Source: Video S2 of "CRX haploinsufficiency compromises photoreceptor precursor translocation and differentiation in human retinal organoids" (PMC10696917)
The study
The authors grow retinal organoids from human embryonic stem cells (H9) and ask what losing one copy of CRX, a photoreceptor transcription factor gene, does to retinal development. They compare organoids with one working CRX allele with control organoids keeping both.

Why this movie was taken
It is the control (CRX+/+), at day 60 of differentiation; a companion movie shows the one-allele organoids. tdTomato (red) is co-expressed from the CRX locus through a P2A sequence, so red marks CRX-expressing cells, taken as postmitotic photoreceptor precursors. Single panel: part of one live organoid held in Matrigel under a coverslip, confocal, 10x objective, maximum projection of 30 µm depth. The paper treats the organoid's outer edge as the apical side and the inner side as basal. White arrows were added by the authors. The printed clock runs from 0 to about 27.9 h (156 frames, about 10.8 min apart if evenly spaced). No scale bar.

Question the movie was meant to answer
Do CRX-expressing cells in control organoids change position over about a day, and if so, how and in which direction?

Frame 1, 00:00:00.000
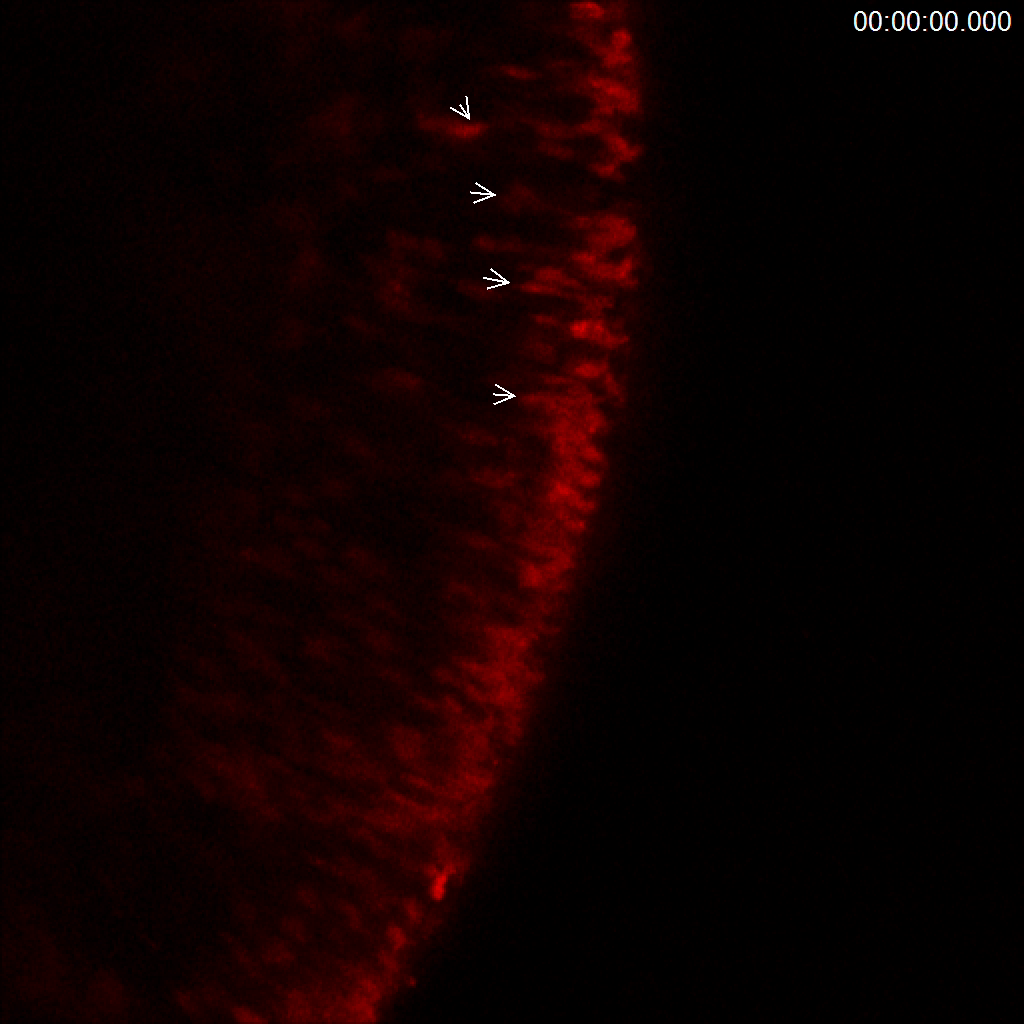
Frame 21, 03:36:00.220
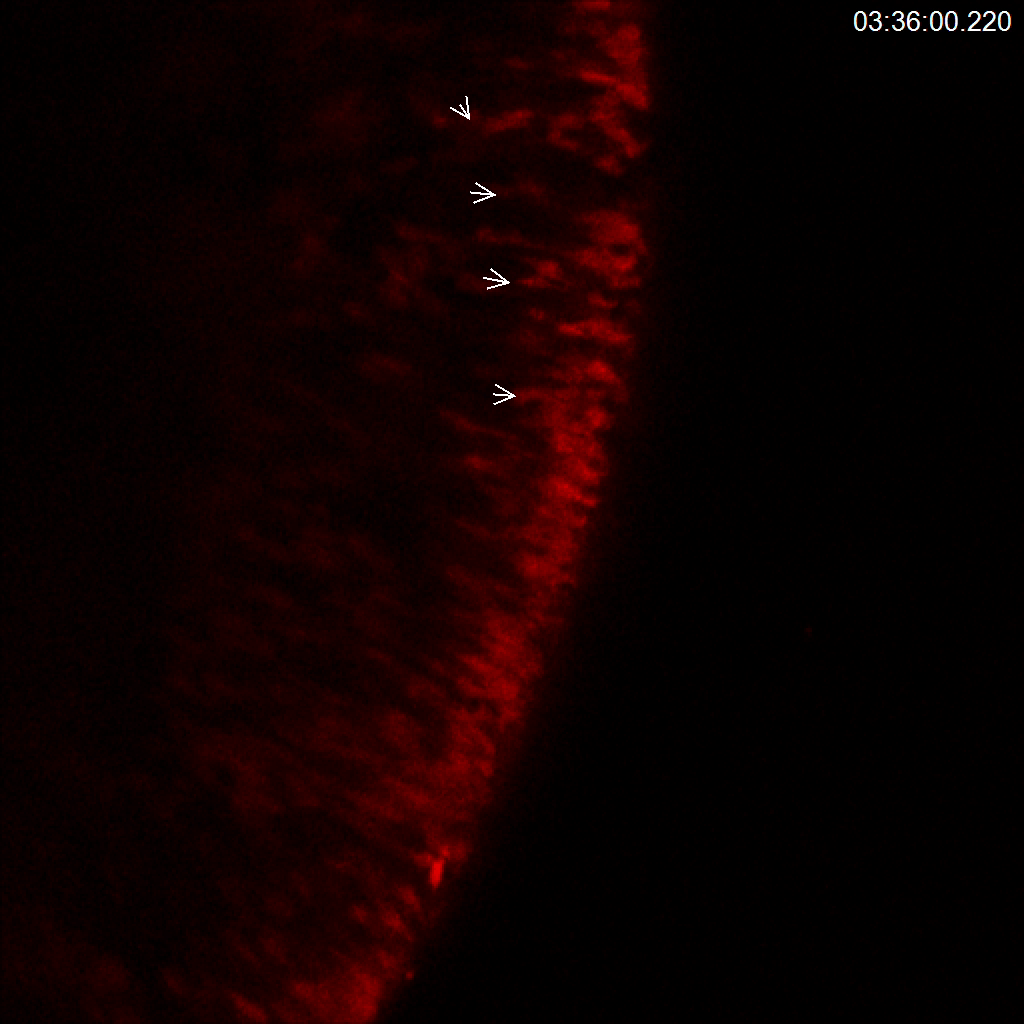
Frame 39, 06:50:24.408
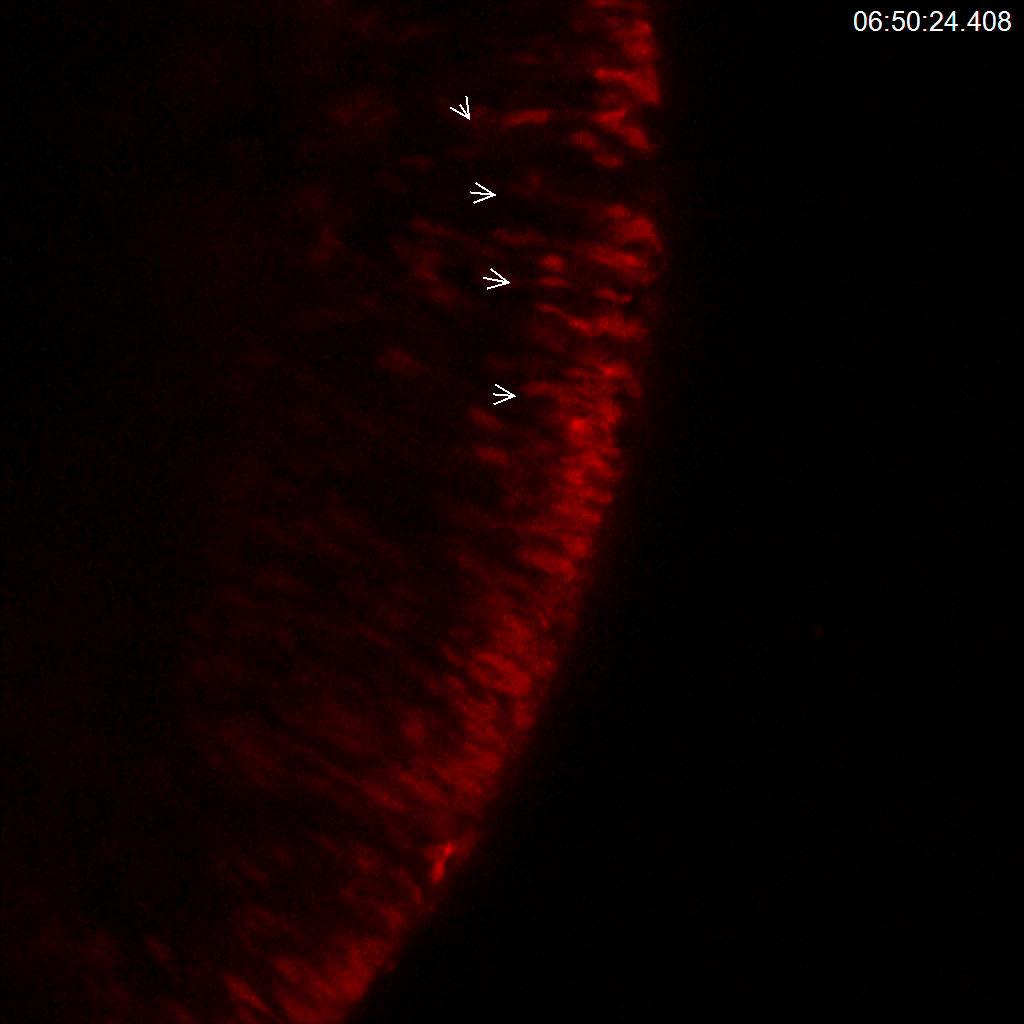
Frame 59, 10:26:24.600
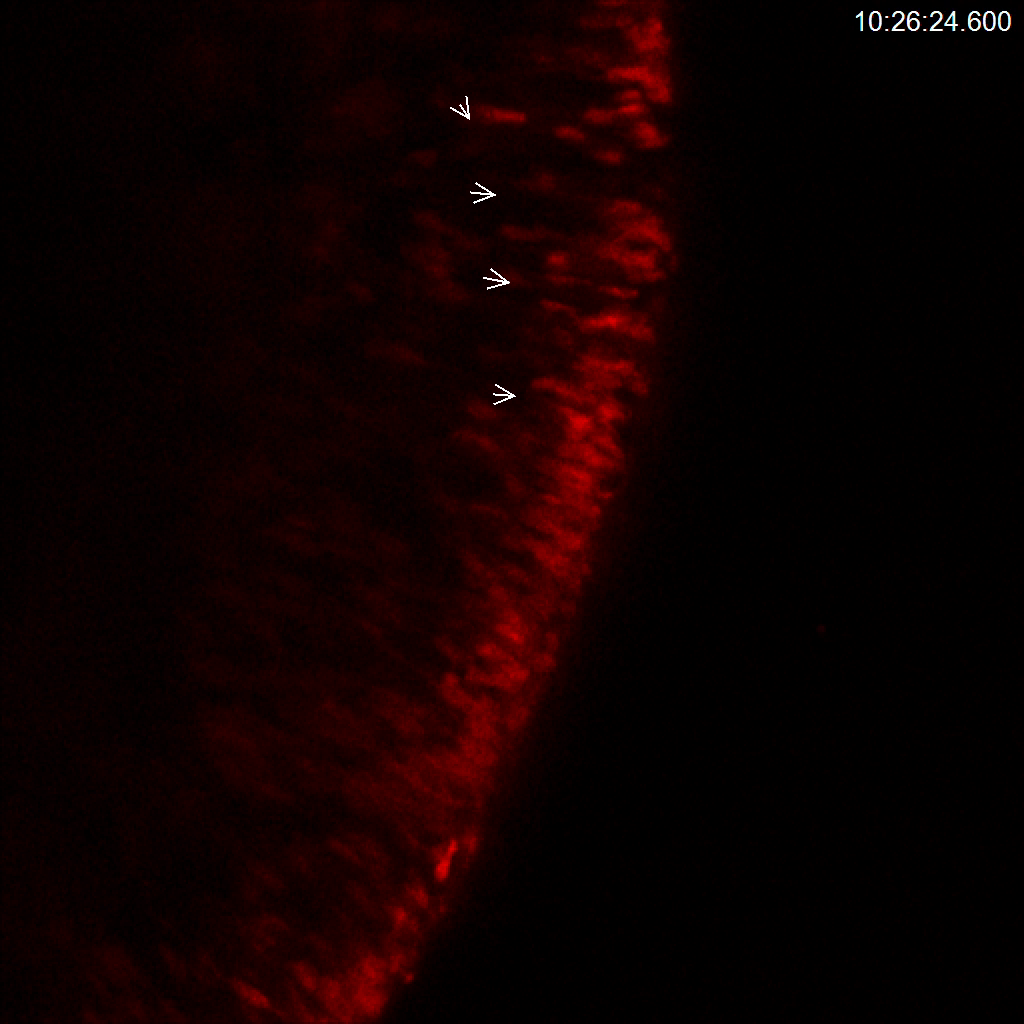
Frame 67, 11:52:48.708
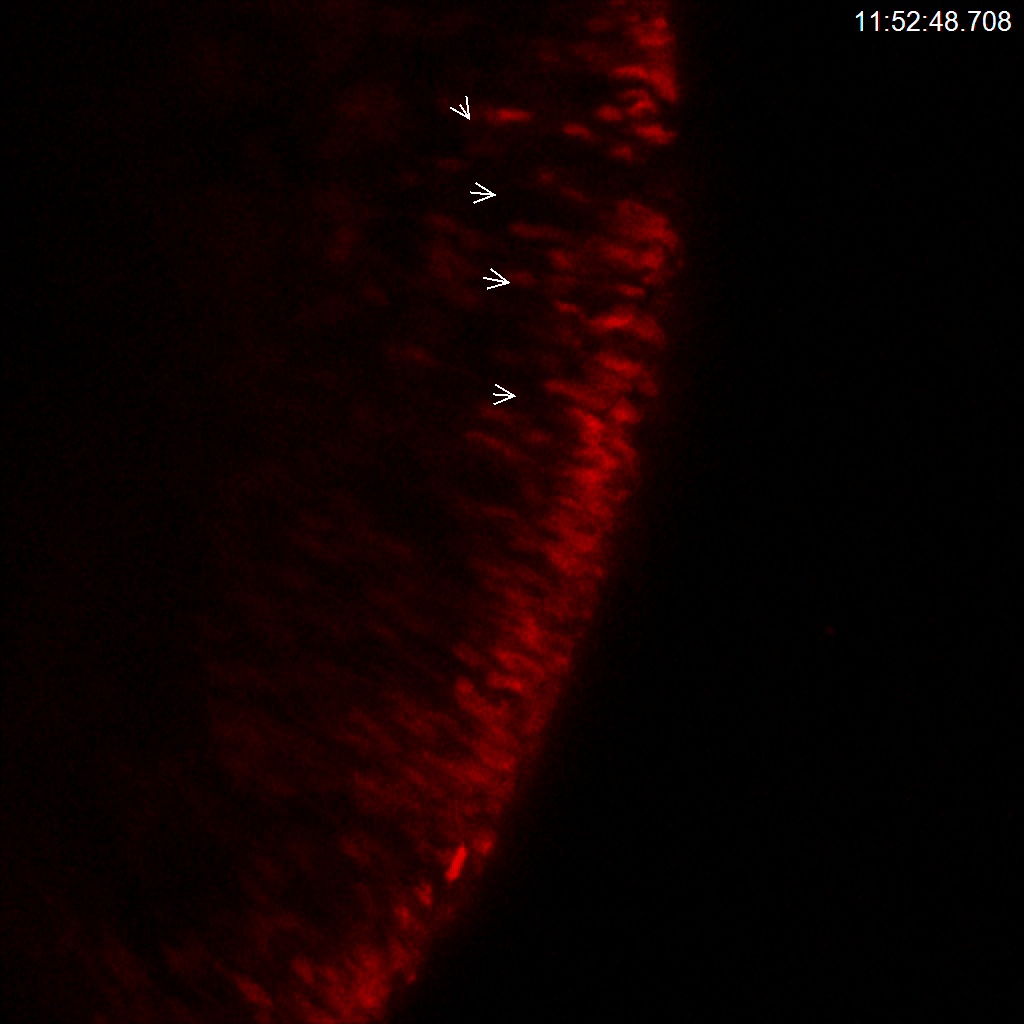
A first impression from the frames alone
A postmitotic precursor advances apically for hours and then gives most of it back. Seen: the slender soma waits, advances toward the apical edge until about 5 h, holds, then slides basally until about 10 h, while the edge beside it moves only outward. Known: newborn mouse rod precursors move both ways, with fast apical runs and slower returns. Inference: this human precursor makes a similar excursion, but with advance and return of similar duration (three to four hours each). That symmetry is unlike the mouse pattern and could reflect balanced forces, crowding or a different cell type such as a cone precursor. It is the strongest cell movement here that drift cannot explain.

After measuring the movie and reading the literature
Marked migrating cell goes forward, then back
In one lab-grown human retina, a young light-sensing cell that the authors marked as moving outward ran about one and a half cell lengths toward the surface, slid back more slowly while three of five nearby tracked cells also moved inward, and ended the day almost as far from the surface as it began.

The movement is real, in one cell of one organoid. The uppermost arrowed CRX-reporter cell waits about 1.3 h, runs apically until 4.3 h, holds until about 6.7 h and slides basally until about 10.8 h. Its distance to the local edge goes from 181 to 133 and back to 171 px. Both tips shift, the soma stays bright and steps are small, so tilt, defocus or a swapped cell are poor explanations. Depth is untestable in a projection. The cell gives back about 79% of its gain relative to the advancing edge, but only about 40% in the image.

Symmetry holds only partly. Durations are of similar order, but the first advance is faster than the return: about 20 against 6-9 px/h, or 17 against 9-11 relative to the edge. That resembles mouse rods. Two results warn against making this a rule. The cell's second, smaller cycle has about equal speeds. And of five main-movie tracks with excursions of at least 20 px, three were faster apically, none by more than 1.5-fold. Cone identity and balanced forces are untested.

The first return was not solitary. Of five other tracks in the same radial lane, three also moved basally in the image, against one of 40 outside it; two moved apically. Two template-tracked neighbours correlate with the cell (0.66 and 0.56), while arrowed cells 2 and 3 do not. Near tracks co-move weakly in both movies. But the second return was shared by none of 12 lane tracks. Passive displacement, as the mouse authors propose, is plausible for the first return, not shown. The deepest cell turned first, which does not fit a simple push from the apical side; that is one event.

This is the largest excursion of 149 tracks, and none of 142 in the one-allele movie is as large. One organoid per genotype supports no genotype claim.

The source paper reports pauses and mixed directions, but labels this arrowed cell as apical and says basal-moving cells were not clearly visible in this movie. Fig. 5, its only live-imaging figure, does not plot the return. By the end the cell moved 64 px while the edge moved 55, so most of this cell's apparent apical shift is matched by edge movement. I did not recompute the paper's direction classes.

Verdict: observation confirmed; a human organoid example of a known kind of movement; cause untested.

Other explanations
1. Active, cell-autonomous two-way migration, with some neighbours following: about 20%. For: the cell leads N2 in both directions and N1 on the return; its second return is unshared (0 of 12). Against: 3 of 5 neighbours share the first, larger return.
2. Balanced forces or a cone precursor, as the first reader proposed: about 10%. For: durations are of similar order and the second cycle is about symmetric. Against: the first cycle, the one claimed, is unequal. No cone or rod marker, so cell type is untested.
3. Local tissue flow or unstable mounting: about 7%. For: some neighbours move too; the paper says the first hours can be unstable. Against: the cell moved 60 px while N1 moved about 20; 39 of 40 tracks outside the lane did not retreat by more than 5 px.
4. Focus, tilt or two linked cells: about 3%. Against: small continuous steps, both tips move, brightness kept. A dimmer cell just basal to it is left behind at f1-12. Depth cannot be seen in a projection.

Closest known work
Nearest, opened: PMC8356022. Mouse rod nuclei make rapid apical runs (above 0.3 µm/min, about 1 h), then slower basal drift with pauses, repeating in about 3% over 12 h; passive displacement by neighbours is proposed for the return. Same: apical run, slower first return, a second cycle, rarity. Differs: human organoid, CRX reporter at day 60, run of about 3 h, second cycle without speed asymmetry, pixel units so their speed threshold cannot be tested. Left as new: one human example, and labelled neighbours seen sharing one return.
PMC5767219 (review, passages opened): cites live imaging of human ES-derived retina (Kaewkhaw 2015, not opened) showing slow basal-to-apical movement; no return mentioned in the passages read.
PMC10696917 (source, opened): same movie, described as apical.
Abstract openings only: PMC3465324 (cone nuclei and LINC), PMC4309187 (crowding by interkinetic migration), PMC2791877 (stochastic interkinetic migration).
From memory, not found by search, untested: a study on bidirectional photoreceptor migration avoiding spatial competition (Rocha-Martins).

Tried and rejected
- Fast-out, slow-back as a general rule here: not supported (0 of 5 tracks by more than 1.5-fold), nor in this cell's second cycle.
- Neighbour sharing as a rule for returns: not supported by the second return (0 of 12).
- First population tracker fragmented the known cell; its counts were discarded. The revised one recovers it as top hit.
- S1 arrowed cell as a repeat: an early track stuck on the drawn arrow; the masked re-track gave no clean advance.
- A dark nucleus leading or pushing the cell: gaps visible but not trackable.
- Micrometre scale: circle radii 1612 and 1316 px give no reliable calibration.

